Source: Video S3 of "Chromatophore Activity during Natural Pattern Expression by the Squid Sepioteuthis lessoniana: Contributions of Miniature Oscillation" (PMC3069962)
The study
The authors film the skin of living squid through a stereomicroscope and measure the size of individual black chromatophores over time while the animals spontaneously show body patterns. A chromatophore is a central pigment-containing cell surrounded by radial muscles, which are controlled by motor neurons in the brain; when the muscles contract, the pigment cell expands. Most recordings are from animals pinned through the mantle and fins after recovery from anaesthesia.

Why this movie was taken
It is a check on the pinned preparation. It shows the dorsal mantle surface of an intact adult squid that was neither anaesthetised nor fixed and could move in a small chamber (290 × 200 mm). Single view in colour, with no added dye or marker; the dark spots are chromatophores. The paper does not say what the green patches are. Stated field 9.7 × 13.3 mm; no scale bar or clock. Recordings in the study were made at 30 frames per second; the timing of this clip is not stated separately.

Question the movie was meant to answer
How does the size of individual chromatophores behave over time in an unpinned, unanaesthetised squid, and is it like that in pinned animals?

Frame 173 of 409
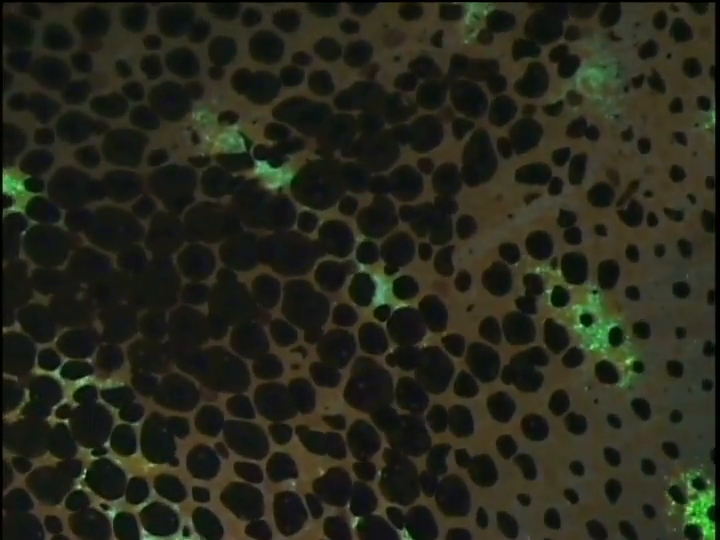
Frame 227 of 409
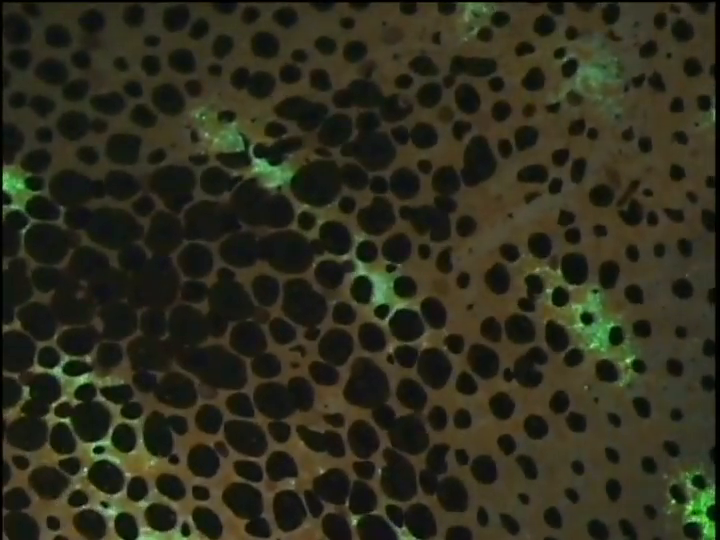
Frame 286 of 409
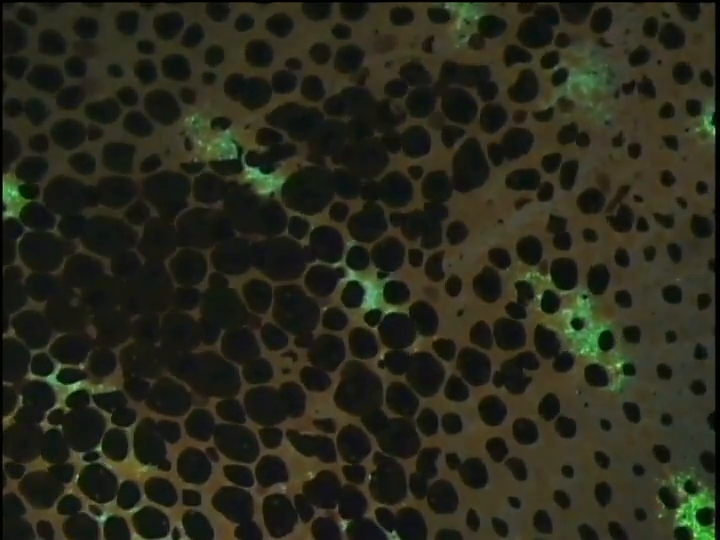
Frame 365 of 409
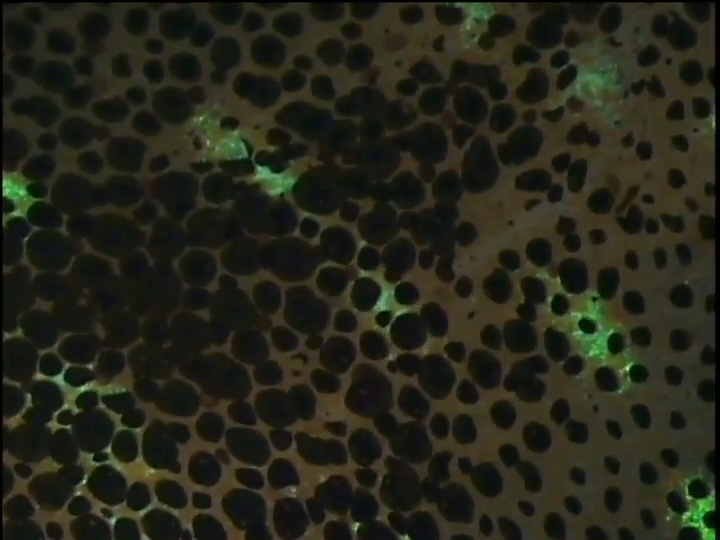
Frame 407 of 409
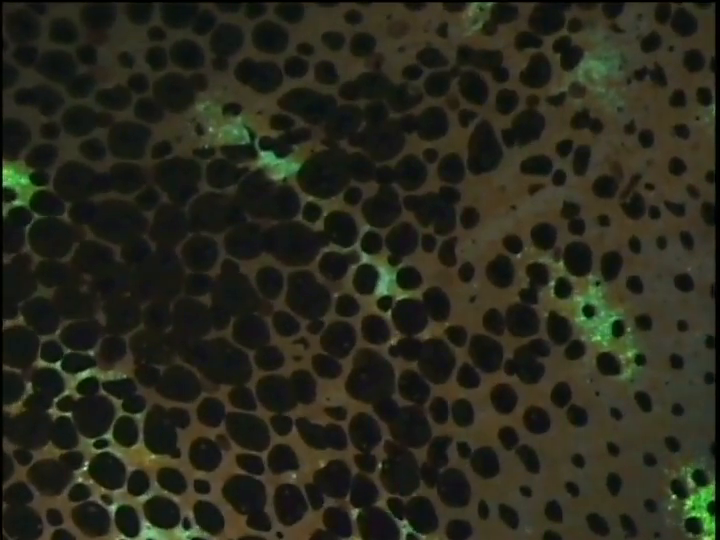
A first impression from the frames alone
Shared pulses peak first in boundary cells and one to three frames later in the pale dots. The tracking in the notes finds the same order in several pulses (near frame 157, during 333-365, and after 365). If playback is 30 frames/s, the delay is about 0.03-0.1 s. Inference: this could be a small travelling wave of drive across the skin, a staggered motor command, or a longer travel time in small sacs. Position and resting size vary together here, so the movie's gross trend does not separate them. The small cells lying among large boundary discs are a natural control.

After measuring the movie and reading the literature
Pale squid spots trail dark neighbours very slightly
In one film of an unrestrained squid, pale-side dots swelled slightly later than cells at the edge of the dark patch in 9 of 10 shared flickers, typically by under half a video frame; both a spot's size and its position matter, the cause is unresolved, and the peak order was not seen in three flashes of the pinned animals.

The tests that went against the reader come first. Pale-dot peaks were later in only 5 of 10 shared pulses and never by three frames; extrapolated onset was later in 5 of 10, with a median difference of zero. In the pinned films, 0 of 3 flashes showed the peak order, though a third of those frames are duplicates. High-speed film, nerve recordings or a second free squid would be needed to settle cause, and none exists here.

A squid darkens its skin by stretching pigment sacs with muscles driven from the brain. Following 202 spots, I find plain shared pulses and a small lag that is consistent in direction. By whole-waveform lag, pale dots trail the cells at the dark patch's edge in 10 of 10 pulses with one threshold and 9 of 10 with another, by a median of 0.45 or 0.28 frame. Only 2 of 10 pulses, 158 and 364, reach one frame. The lag is absent from camera motion, and artificial shifts were recovered.

The small cells among the large discs were the reader's control. They give a split answer. Small cells lag large ones within x=300-620 in 9 of 10 pulses, so size matters. But size-matched pale cells still lag edge cells in 8 of 8 or 7 of 9 pulses, and position's coefficient is about twice that of size. Close small-large neighbours hardly differ, and among pale dots size shows no clear effect in 9 pulses. Neither size nor place alone suffices.

What causes the lag is inference. A simultaneous command with different response shapes fits the level mean onset and later half-rise, 7 of 10 pulses. Yet pale cells do not reliably rise more slowly (7 of 10, p=0.375), and the near-ceiling test was weak. Staggered motor commands fit the size-matched lag and the onset leads at 174 and 213; 383 reverses. A travelling wave has little support: lag rises with distance inside the pale field in 8 of 10 or 6 of 10 pulses depending on threshold, mostly weakly.

The source paper's text, Figures 1-5 and Figure S1 report frequency and zero-lag synchrony but no delays. The nearest work, flash responses of single chromatophores in another squid, already shows similar starts with later timings varying by region. What is left as new is a sub-frame lag in one clip, of modest interest.

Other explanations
1. Staggered or separate motor commands to the two sides, about 33%. For: size-matched pale cells still lag boundary cells in 8 of 8 pulses (local, p=0.008) and 7 of 9 (fixed, p=0.03), though by only about 0.3 and 0.15 frame; position's coefficient is about twice that of log resting area (0.20 v 0.10 frame per SD, x>300); onset leads at 174 and 213; delay varies between pulses. Against: average onset difference is zero; 383 reverses; delay is 0-0.3 frame at 220, 344 and 383. In the model over all cells with the local threshold the position term is not clear (0.106 +- 0.061). Variable delay could also reflect starting size (rho -0.59, p=0.07 local; -0.45, p=0.19 fixed).

2. A travelling wave, about 7%. For: at 158, 0.47 +- 0.09 frame per 100 px over x>300; within the pale field lag increases with x in 8 of 10 pulses (fixed) but 6 of 10 (local), mostly weakly. Against: x-slopes within x>600 are indistinguishable from zero at 213, 220, 238, 288, 344 and 383.

3. Artefact of thresholding, fit selection or duplicated frames, about 10%. For: sub-frame size; the median falls from 0.45 to 0.28 frame with a fixed threshold; background darkens in pulse 158. Against: direction survives both thresholds; zero motion lag; injected shifts recovered.

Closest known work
Nearest: PMC8250766 (opened, keyword passages). Single chromatophores of Doryteuthis pealeii after a light flash: mean latency about 50 ms (+- 16.67 ms), with half-response times differing between body regions. Same: similar starts, later timings that differ by place. Differs: evoked response, whole body regions. Left as new: only a sub-frame feature-to-background lag in spontaneous pulses, with size and position both contributing, in one clip.

PMC3069962 (source, opened): same movie; frequency and zero-lag synchrony, no delays.

PMC12303566 and PMC13345625 (opened, keyword passages): tracking and motor-unit separation; the latter discusses overlapping units smoothing pattern boundaries. No such delay in the passages found.

PMC5474490 (opened, keyword passages): flicker, pulses and passing waves, including Sepioteuthis; one passing-wave display takes about 7 s to cross the mantle.

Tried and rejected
Per-cell peak times: too quantised, and two pulses merged around duplicate frame 382; pooled slope of peak time on x was -0.01 +- 0.07 (all cells) and 0.12 +- 0.06 (x>450). Regressions in checks failed numerically; checks replace them. Delay v pulse amplitude: none (rho 0.14 and 0.09). Steady oscillation in S1/S2: 1 and 0 feature cells followed the background rhythm (r>0.4), so not testable. Frames 4-147: about 0.3 frame lag, r=0.50. My first account gave size and ceiling more weight; a check lowered it. Not possible here: high-speed film, nerve or muscle recording, a second unpinned animal. Searches found no report of this delay.

